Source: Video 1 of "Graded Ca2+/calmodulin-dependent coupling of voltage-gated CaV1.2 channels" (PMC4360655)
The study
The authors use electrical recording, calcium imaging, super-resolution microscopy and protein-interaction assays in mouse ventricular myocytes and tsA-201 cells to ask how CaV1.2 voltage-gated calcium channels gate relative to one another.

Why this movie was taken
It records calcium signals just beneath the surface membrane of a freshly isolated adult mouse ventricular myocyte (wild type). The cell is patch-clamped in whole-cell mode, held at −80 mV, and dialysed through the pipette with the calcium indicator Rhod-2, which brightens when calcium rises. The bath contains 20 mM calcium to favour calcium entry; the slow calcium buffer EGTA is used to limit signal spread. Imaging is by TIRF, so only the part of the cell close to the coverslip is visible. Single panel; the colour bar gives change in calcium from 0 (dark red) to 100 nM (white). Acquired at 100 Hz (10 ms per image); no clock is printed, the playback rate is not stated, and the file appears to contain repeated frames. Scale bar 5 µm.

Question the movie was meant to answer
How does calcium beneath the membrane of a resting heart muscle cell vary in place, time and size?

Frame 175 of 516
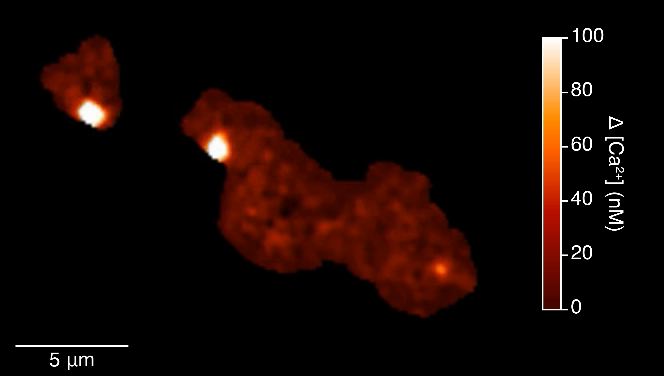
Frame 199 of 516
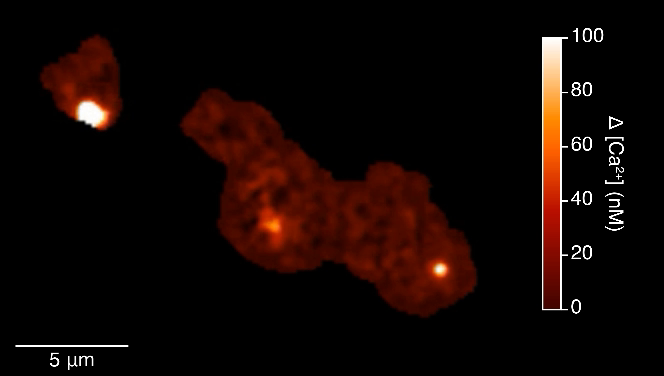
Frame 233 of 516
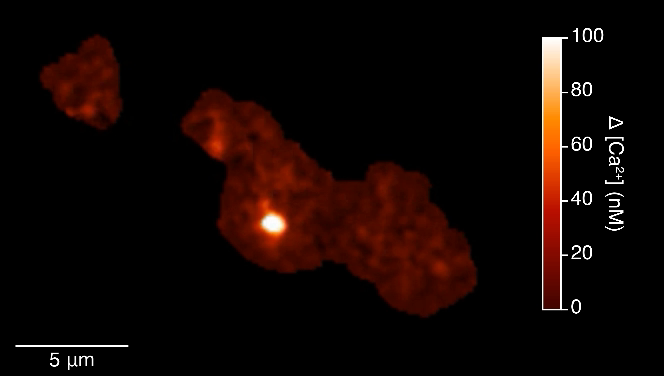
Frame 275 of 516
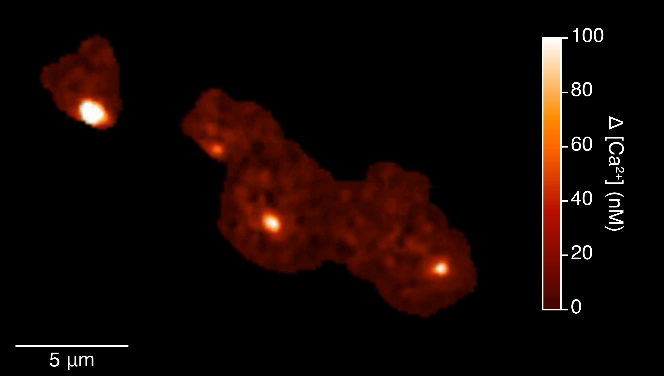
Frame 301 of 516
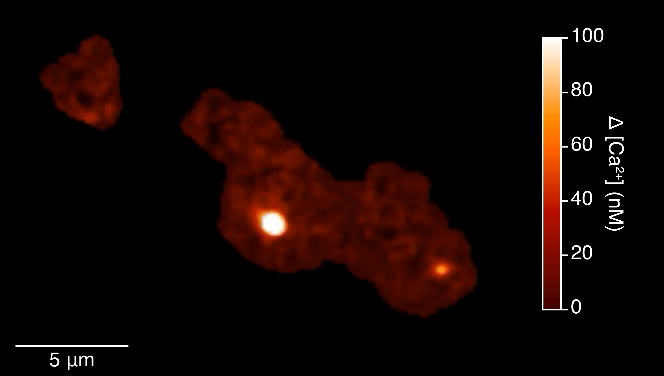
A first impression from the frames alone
Very long high-calcium bouts at −80 mV that resist inactivation. Seen: the small footprint stays above 100 nM for nearly 50 images with one brief dip, and the mid-footprint stays active for about 80, about 0.5 and 0.8 s if each frame is 10 ms. Known: CaV1.2 should rarely open at −80 mV, and calcium-dependent inactivation should oppose long openings. Inference: these may be channels in a long-opening mode, or a cluster continually replenished by reopening. Another calcium-permeable channel, a local membrane leak, or repeated store release has not been excluded here.

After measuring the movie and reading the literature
Half-second-plus calcium bouts at resting heart-cell membrane
In one resting heart cell, two fixed spots under the membrane stay calcium-rich for about 0.5 and 0.8 seconds; the bouts are real, the paper already plots the longer one, and clusters of calcium channels reopening together is the likeliest but untested cause.

What could not be tested comes first. The movie carries no channel blocker, store depletion, voltage step or current trace, so the source of the calcium and any resistance to inactivation are inferred. The evidence is two bouts in one heart cell.

Both bouts are there. At the small footprint the core is clipped at about 100 nM for 38 consecutive images (175-212), or 49 (175-223) allowing gaps of up to two. At the mid footprint the local mean stays above 45 nM for 79 images (230-308). No repeated frames were found, and two published traces align with the movie against a 1 s bar, so an image is about 10 ms and the bouts last about 0.5 and 0.8 s.

They are not drift or lighting: each source is 0.6-0.77 um wide and nearly immobile, sites are only weakly correlated (at most 0.34), and the background falls. Slow dye washout is also unlikely, since the signal can halve within one image at the mid footprint; the small-footprint bout ends more slowly, over five or six images.

The mid-footprint level wanders throughout, and the flat top at the small footprint is largely display clipping. This fits overlapping reopening of clustered channels better than channels locked open, at about 0.65. In one CaV1.2-expressing tsA-201 cell, long runs occur after channel pairing and not before. Several results pull the other way: coupling values are modest (0.28 at c, 0.11 at e); site e is nearly tonic; a cell with calcium-insensitive calmodulin shows one lasting step with zero coupling; and the tsA-201 cell says nothing about store release in a myocyte. A long-opening mode, another channel and store release remain open. A bout at a multi-channel site does not show that any one channel resists inactivation.

The source paper has the core. Figure 1D panel c is the mid-footprint bout (r=0.88), read as cooperative CaV1.2 opening, and the text says of tsA-201 cells that active sites 'appear to lack CDI'. Sister work on CaV1.3 is similar. The older papers on constitutively active L-type channels could not be opened. What remains is descriptive: two durations and an unplotted bout.

Figure 1D panels a and e do not follow the movie at the sites they appear to mark (r=0.12, 0.24), while b and c do (0.74, 0.88). The small-footprint bout is in Video 1 but not in the trace labelled a. Digitisation was by hand; the reason is unknown.

Verdict: observation confirmed, interpretation partly supported, ordinary for this field.

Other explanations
1. Long-opening (mode-2-like) or inactivation-deficient gating of individual channels, ~0.17. For: site e is nearly tonic (>25 nM in 71% of frames); Fig 5B's lasting kappa-0 step; the a bout looks flat. Against: the a flat top is largely clipping, and the c bout fluctuates over several levels. Not separable here, and may coexist with the best explanation.
2. Repeated sarcoplasmic-reticulum release, ~0.08. For: the cell is a myocyte and no store block is described. Against: FWHM 0.6-0.77 um; sparks are usually wider and tens of ms long (established knowledge; EGTA would narrow them). The Video 2 support is from another cell type, so it does not exclude this in the myocyte.
3. Another calcium-permeable channel (CaV1.3, TRP), ~0.08. CaV1.3S gives multi-quantal sparklets at -80 mV in like solutions (PMC4869912). Not excluded.
4. Local membrane leak, ~0.01. Against: repeated fast return toward baseline at fixed spots.
5. Imaging artefact, ~0.01. Against: stable centroids, no repeated frames, weakly correlated sites. Clipping does exaggerate the plateau at a.

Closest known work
Nearest opened: PMC4360655 (the source): same c bout, same coupling interpretation; 'lack CDI' is said for tsA-201 cells only. Left as new: a duration for the two bouts and the unplotted a bout, which is descriptive only.
PMC4869912 (opened, passages): CaV1.3S sparklets at -80 mV, 20 mM Ca, 10 mM EGTA; multi-quantal coupled openings 'generating persistent and greater' influx. Same method and logic; differs in channel and cell.
PMC3974850 (opened, passages; abstract): L-type sparklets in bladder muscle, lost without external calcium. Differs: unclamped tissue. Its references list Navedo 2005 'Constitutively active L-type Ca2+ channels' and Navedo 2007 on persistent CaV1.3 sparklets.
PMC7921450 (opened, passages): hyperactive L-type channels in failing rat myocytes, measured at -6.7 mV by patch; not the same.
Not available: PMC1180225 (Navedo 2005), PMC2151539 (Navedo 2006), PMC6462461 (Ito 2019). That the Navedo papers describe persistent sparklets and long-open modes is from memory, a lead only.

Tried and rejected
Repeated frames: none found. Drift or shared illumination: stable centroids, weak site correlations. Slow dye washout: one-frame drops, although the end of the a bout takes about 5-6 frames. Constant time offset rescuing Fig 1D panel a: lags of +/-150 frames give at best r=0.29 with site a and 0.42 with any of four sites; best match to any pixel 0.52. Digitisation was by hand, but the same procedure recovered b and c. Amplitude steps above 100 nM could not be recovered because of clipping; no dwell-time or surrogate test of bout length was run.

